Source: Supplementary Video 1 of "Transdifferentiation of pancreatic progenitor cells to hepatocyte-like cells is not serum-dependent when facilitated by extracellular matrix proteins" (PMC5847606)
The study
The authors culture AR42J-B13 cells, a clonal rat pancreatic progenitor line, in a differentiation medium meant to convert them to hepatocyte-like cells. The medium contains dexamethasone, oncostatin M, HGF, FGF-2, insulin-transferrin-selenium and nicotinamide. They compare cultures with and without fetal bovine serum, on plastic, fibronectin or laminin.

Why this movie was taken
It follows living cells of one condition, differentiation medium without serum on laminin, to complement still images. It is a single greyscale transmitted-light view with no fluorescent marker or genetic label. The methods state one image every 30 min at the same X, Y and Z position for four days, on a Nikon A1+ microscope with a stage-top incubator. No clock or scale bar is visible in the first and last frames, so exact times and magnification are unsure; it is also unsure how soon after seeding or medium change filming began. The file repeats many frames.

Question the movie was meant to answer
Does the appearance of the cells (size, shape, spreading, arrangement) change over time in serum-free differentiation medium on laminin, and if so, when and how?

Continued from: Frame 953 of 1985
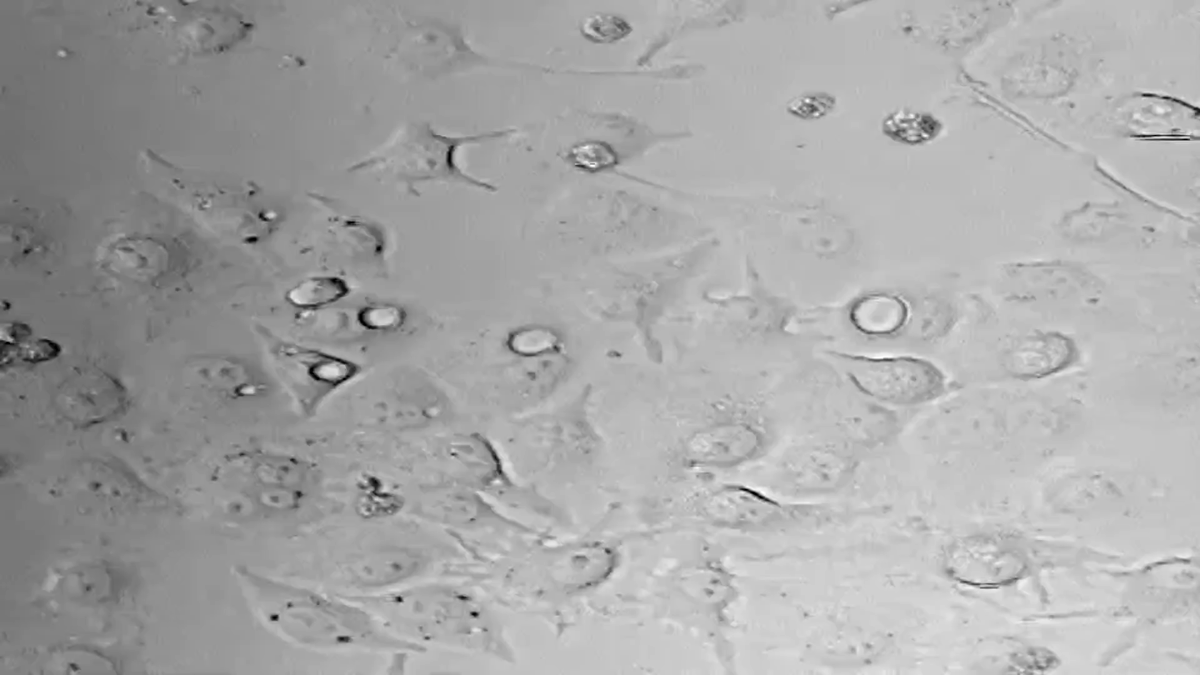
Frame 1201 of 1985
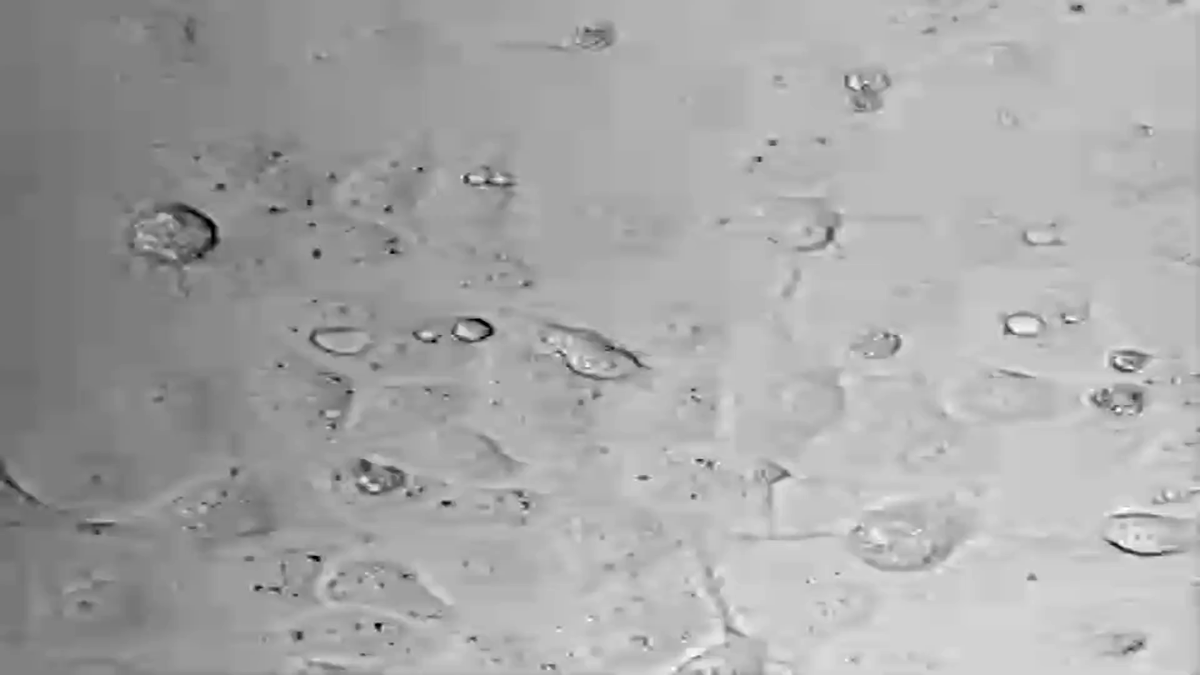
The flat layer persists for about twelve hours while another wave of division passes through it. Between about seven and eleven hours into this stretch, three flat cells at upper left round up and two flat cells replace each within about an hour; one shows a clear cleft. At lower left, two sisters born about 17 hours earlier give way to four cells, so they probably cycle in under a day, and conversion has not yet stopped their proliferation.

The flat cell beside the upper-left group behaves differently: it draws its body up over several hours, trailing ragged retraction fibres, then stays round and increasingly granular for about five more. That is slow for ordinary mitosis, so failing integrin adhesion, early death or mitotic arrest is likelier. The lower-right cell sprouts branched arms, pulls them in and broadens again. Right of centre, a cell rounds for about two hours and then breaks down into a small granular body beside a vacuole-like remnant, which favours death.

Dark granules multiply in the cells at upper left, probably lysosomes, lipid or engulfed debris; without a marker they do not show liver identity. The big vacuoles at centre and right vanish early, while those at left shrink and regrow, again favouring fluid-filled compartments. Several knobbly clusters come and go within hours, supporting loose dying cells. The final image is heavily smoothed, so missing outlines do not mean lost cells.

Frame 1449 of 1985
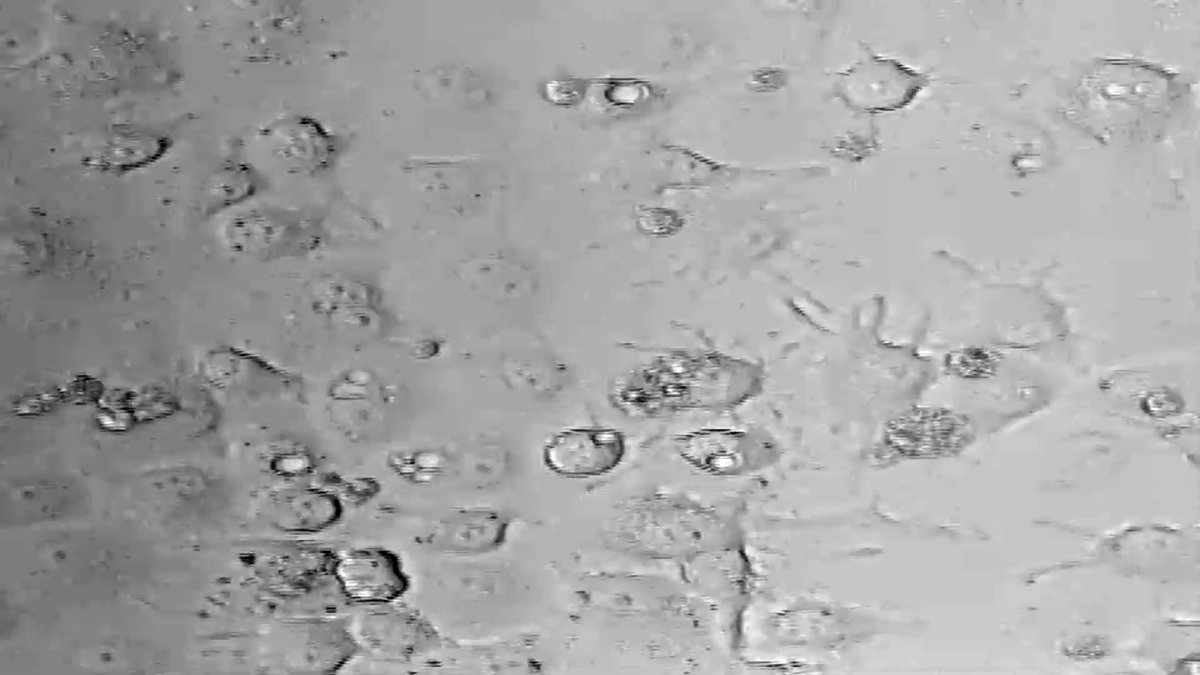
The flat layer is loosening as more cells contract, and some probably die. At right of centre, a bulging cell rounds within about two hours, turns coarsely granular, then collapses into a ragged mass that stays beside its flat neighbours, perhaps partly engulfed. That sequence favours apoptosis followed by breakdown, perhaps because laminin and the supplied factors do not fully replace serum survival signals. The knobbly chain at left also grows, probably from dying cells or debris.

Rounding is not always terminal: an angular left-hand cell flattens within about two hours, and a granular lower-left cell rounds for about two hours and spreads again. The upper-left round cell also re-spreads as one cell with a frilled margin, weakening my reading of death or arrest. A central cell stays round for about three hours before becoming a granular, vacuole-filled body on a broader sheet, so stress or engulfment fits better than ordinary mitosis. Below it, two flat cells that were already separate contract into compact bodies side by side, so they are not new daughters. At lower left, near the end, an elongated granular cell pinches into two lobes within one half-hour step and flattens in the next, so division probably continues.

Other flat cells persist, some fringed with radial spikes or finger-like arms, probably protrusions and retraction fibres. New large vacuoles appear in other cells, so vacuolation continues without showing hepatocyte identity.

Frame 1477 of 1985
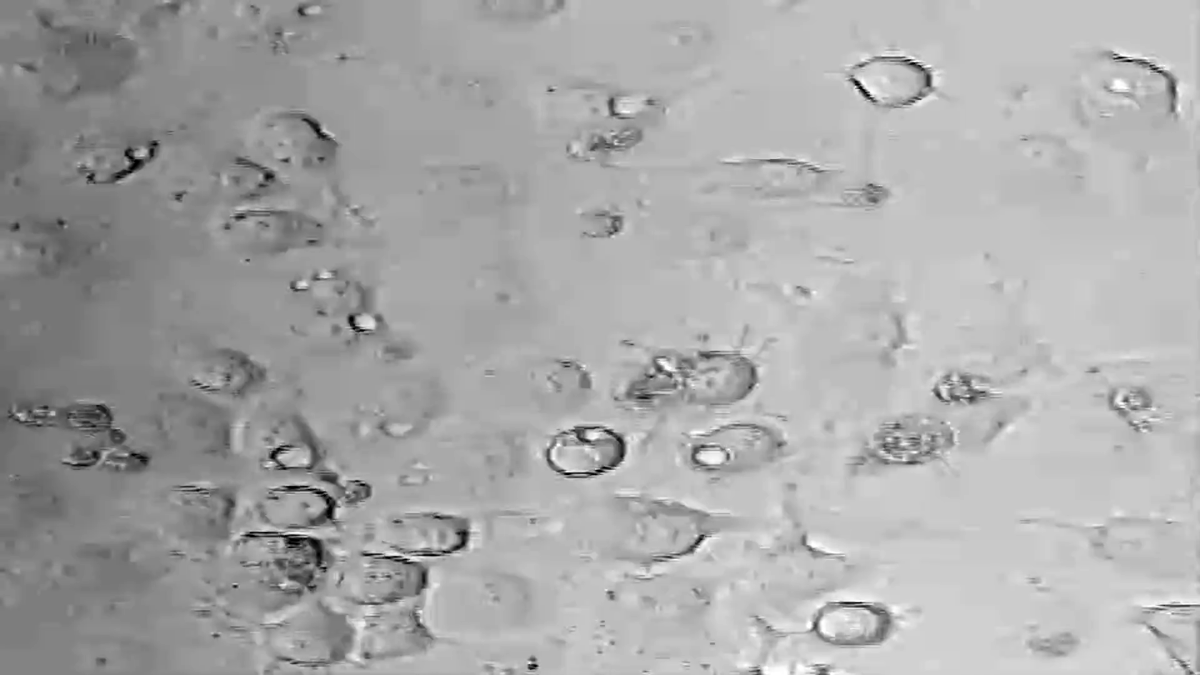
The attached cells keep switching between contraction and spreading, this time within about an hour and a half. At lower left, the bright lobed cell flattens in probably one half-hour step into an angular cell beside its granular neighbour. It and several nearby cells now lie close together with distinct borders, which fits epithelial-type contact but does not show hepatocyte identity. Meanwhile a flat cell low and right of centre rounds into a compact, bright body near thin strands, probably retraction fibres. Mitotic entry or loss of integrin adhesion could explain this; no cleavage is seen.

Above the centre, a spindle widens into a lens shape and shifts, and a knobbly body moves with its tip, suggesting attached debris. The central granular mass condenses beside a smooth cell body, strengthening attachment or engulfment as its explanation.

Large vacuoles still change within single steps: one appears in an upper-left cell. The last steps are heavily smoothed, so vanished thin sheets need not have detached.

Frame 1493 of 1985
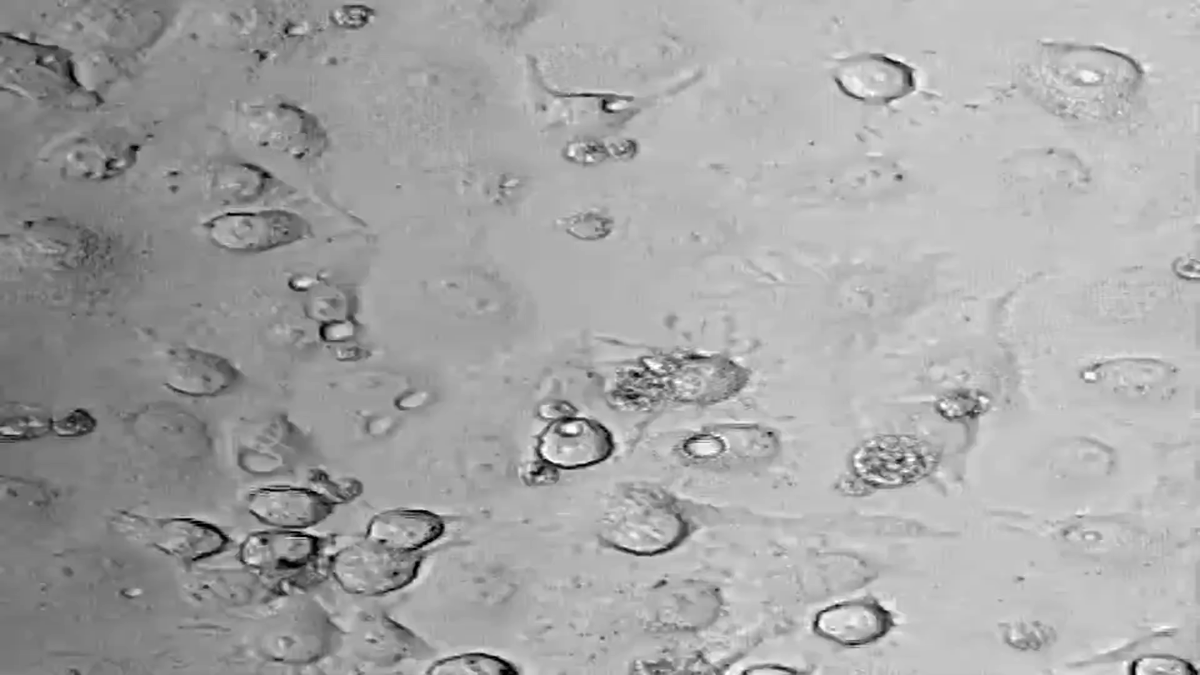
Flat cells keep trading spread for contraction, over probably only about an hour here. Below the centre, the broad granular cell with a long tail draws its body into a compact dome in one step, leaving thin strands along its old path. Myosin contraction with loss of some integrin–laminin adhesions would do this, as would mitotic entry. Several lower-left cells also stand taller, yet the cell near the top stretches into a thin sheet with a smooth concave edge strung between two long arms, probably an actomyosin arc under tension. The lens-shaped spindle gives way to a flat, dark-spotted cell slightly ahead, probably the same cell.

The knobbly body near that spindle separates and then vanishes, so it was not firmly attached as I suggested. At right of centre, a granular cell becomes rounder and coarser, probably dying. The bright body low and right of centre stays compact without visible cleavage; mitosis remains possible. Flat sheets missing earlier are visible again, confirming that smoothing had hidden them.

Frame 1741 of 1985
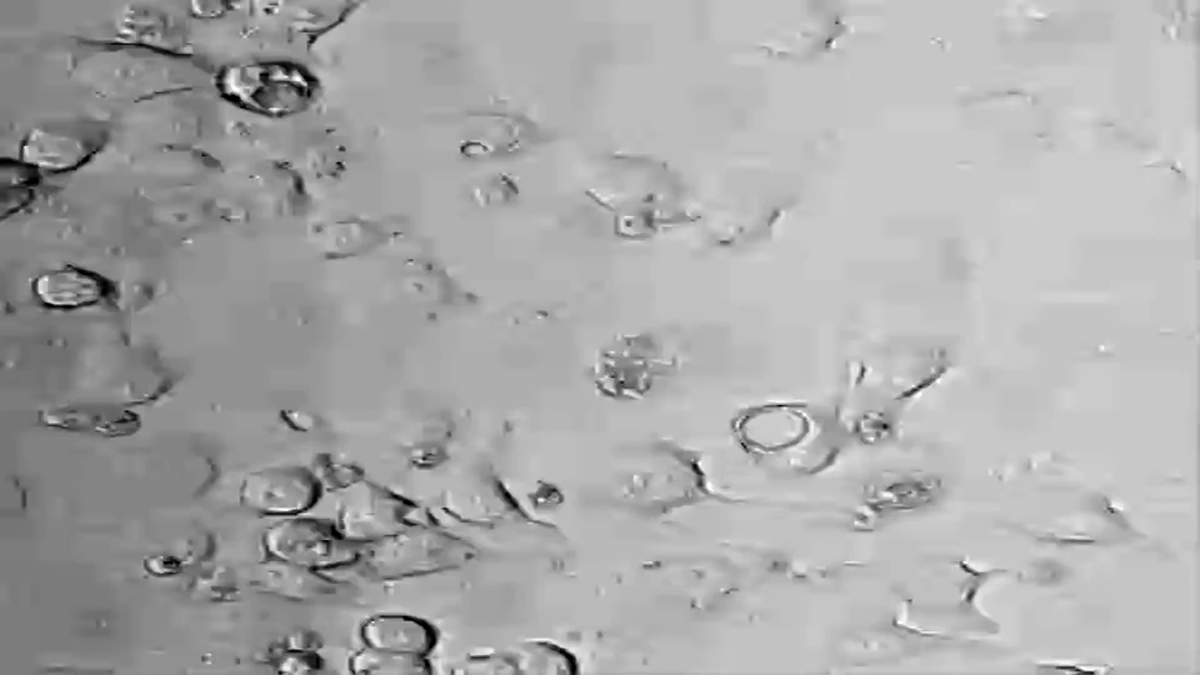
Single cells now diverge: one accumulates fluid while others contract, re-spread and probably divide. Right of centre, a flat cell's vacuole grows over about twelve hours, nearly doubling in width, from a small ring to a compartment filling much of its body. Sustained macropinocytosis or endosome fusion outpacing fluid recycling would explain this; earlier vacuoles mostly swelled and shrank.

The granular domed cell below the centre stays compact for about five hours, then re-spreads as one sheet with a spiky margin, so reversible contraction fits better than mitosis. The compact body low and right of centre also flattens again, within about an hour. At upper left, by contrast, a flat cell draws into a waisted bar within half an hour and two thin cells soon lie in its place, a probable division. At the lower-left edge, a round cell is replaced within about two hours by a tight pair that stays joined, probably daughters, though two cells could have met. Above the dividing cell, a granular spindle rounds and stays round for about seven hours around a large internal body, a vacuole or engulfed cell.

The coarse cell at right shrinks, favouring death. Heavy smoothing at the end hides thin sheets, so they may persist.

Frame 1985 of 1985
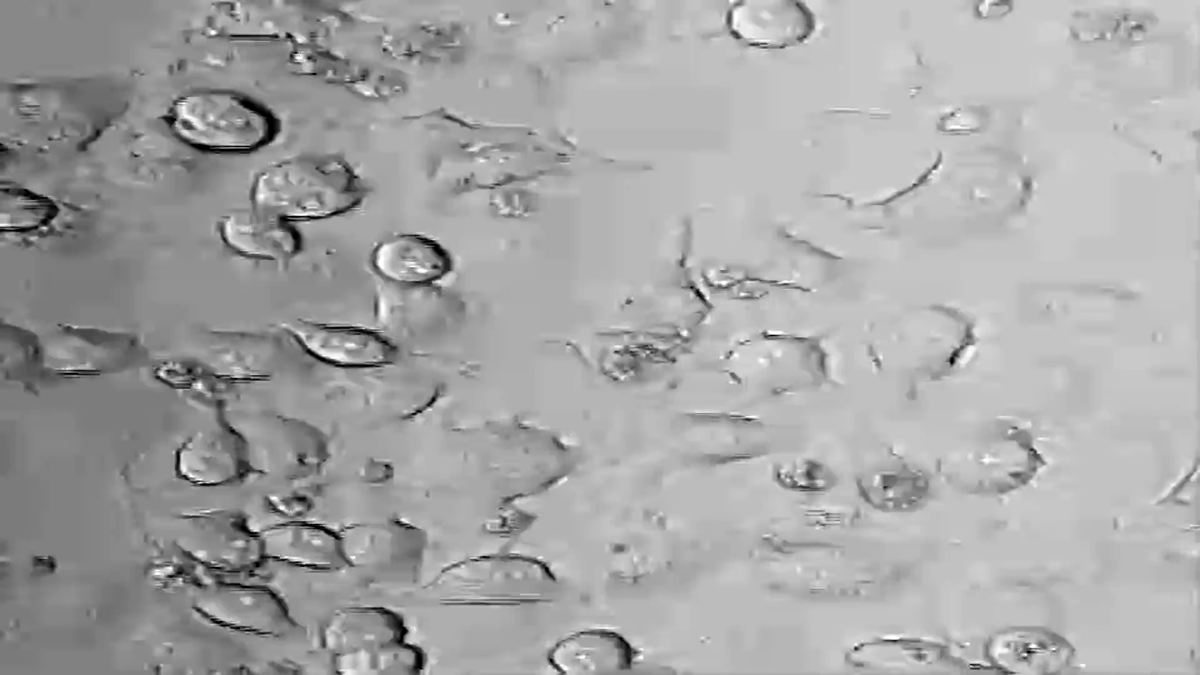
Fluid-filled compartments are swelling and emptying again while more cells lose their spread form. Right of centre, the giant vacuole shrinks over about four hours and then disappears, leaving a compact, granular cell; this corrects my picture of sustained fluid accumulation. At left, another cell's vacuole grows over about six hours and largely vanishes over the next four. Fluid recycling or emptying outward is more likely than lipid storage.

At upper left, the round cell with the large internal body turns coarse and collapses into knobbly debris in one half-hour step, about seven hours into this stretch, so its long rounding ended in probable death. Beside it, a spindle rounds within about two hours and stays round for about six, and a granular flat cell and another just below it also round up. Such prolonged rounding favours weakened integrin adhesion or stress over ordinary mitosis; no cleavage is seen in these cells.

Very broad, thin cells nevertheless persist until smoothing hides them at the end, and cells near the centre briefly link through long processes. Over four days, serum-free culture on laminin gives a larger, flatter but unstable and mixed population; hepatocyte identity remains untested here.

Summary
B13 cells keep their form by balancing actin-driven spreading and integrin–laminin adhesion, neither measured here, against actomyosin tension. The file holds 200 distinct exposures, 99.5 h at the stated 30 min step. At 0 h (frame 1) the population is sparse: spindles, a few thin sheets and many rounded cells. Over the first 6.5 h (to frame 133), cells migrate, switch form and build loose chains that later break. By 19 h (frame 381), some cells flatten and stay flat. Between 22.5 and 35 h (frames 453–701), flattening becomes widespread and a first probable division appears. Repeated divisions and re-spreading then give, by 47 h (frame 949), a patchy layer of broad, granular cells with clear nuclei, some with large vacuoles. A further wave of division follows at about 55–58 h (frames 1101–1169). After 60 h (frame 1201) the layer persists but loosens: cells round for hours, some re-spread, a few probably divide and some probably die. At 99.5 h (frame 1985) several stand rounded beside thin cells. Known B13 conversion involves enlargement and flattening (PMC6148409), but this movie cannot show liver identity.

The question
Yes, appearance changes, and the movie answers this partly. Small spindles and round cells (frames 1, 133) give way to larger, flatter, granular cells in a patchy layer. The shift begins by 19 h (frame 381), spreads between 22.5 and 35 h (frames 453–701) and is clearest near 47 h (frame 949). Cell division adds to the crowding. Later cells remain flat, contract or probably die (frames 1449, 1985), so the change is neither uniform nor fully stable. Elapsed times rest on the stated interval; the delay between medium change and filming is unknown. Heavy smoothing hides thin cells late on. With one condition shown, neither laminin nor serum absence can be named as the cause.

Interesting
First, large vacuoles grow and empty over hours, including a giant one right of centre between about 74 and 93 h (frames 1477–1861). Macropinocytosis or disturbed endosome recycling would fit better than lipid. I am confident they fluctuate, unsure what they are. Fluorescent dextran uptake, LAMP1 and neutral-lipid staining, and macropinocytosis inhibitors would test this.

Second, cells keep dividing in differentiation medium: two sisters born near 38 h probably divide again near 55 h (frames 761–1121). B-13 cells stop proliferating as glucocorticoid converts them (PMC4782989), so conversion was probably incomplete in these cells. Others round and re-spread as one sheet, one with several nuclei (frames 693–949), which suggests failed cytokinesis; treated B13 cultures do contain binucleate cells (PMC6148409). I am fairly confident of the divisions, less of the failures. Histone-GFP with a membrane marker and a FUCCI reporter, followed by transferrin staining of the same cells, would test both.

Third, knobbly clusters near the top leave abruptly at 47.5 h (frames 949–953), when the whole field also jumps, while granular bodies elsewhere stay against flat neighbours (frame 1449). Loose dead cells may wash away while others are engulfed. One rounded cell at upper left collapses directly into such debris (frames 1881–1893). Death is likely, engulfment uncertain. A caspase-3/7 reporter, mixed labelled cells and confocal sections would test both.

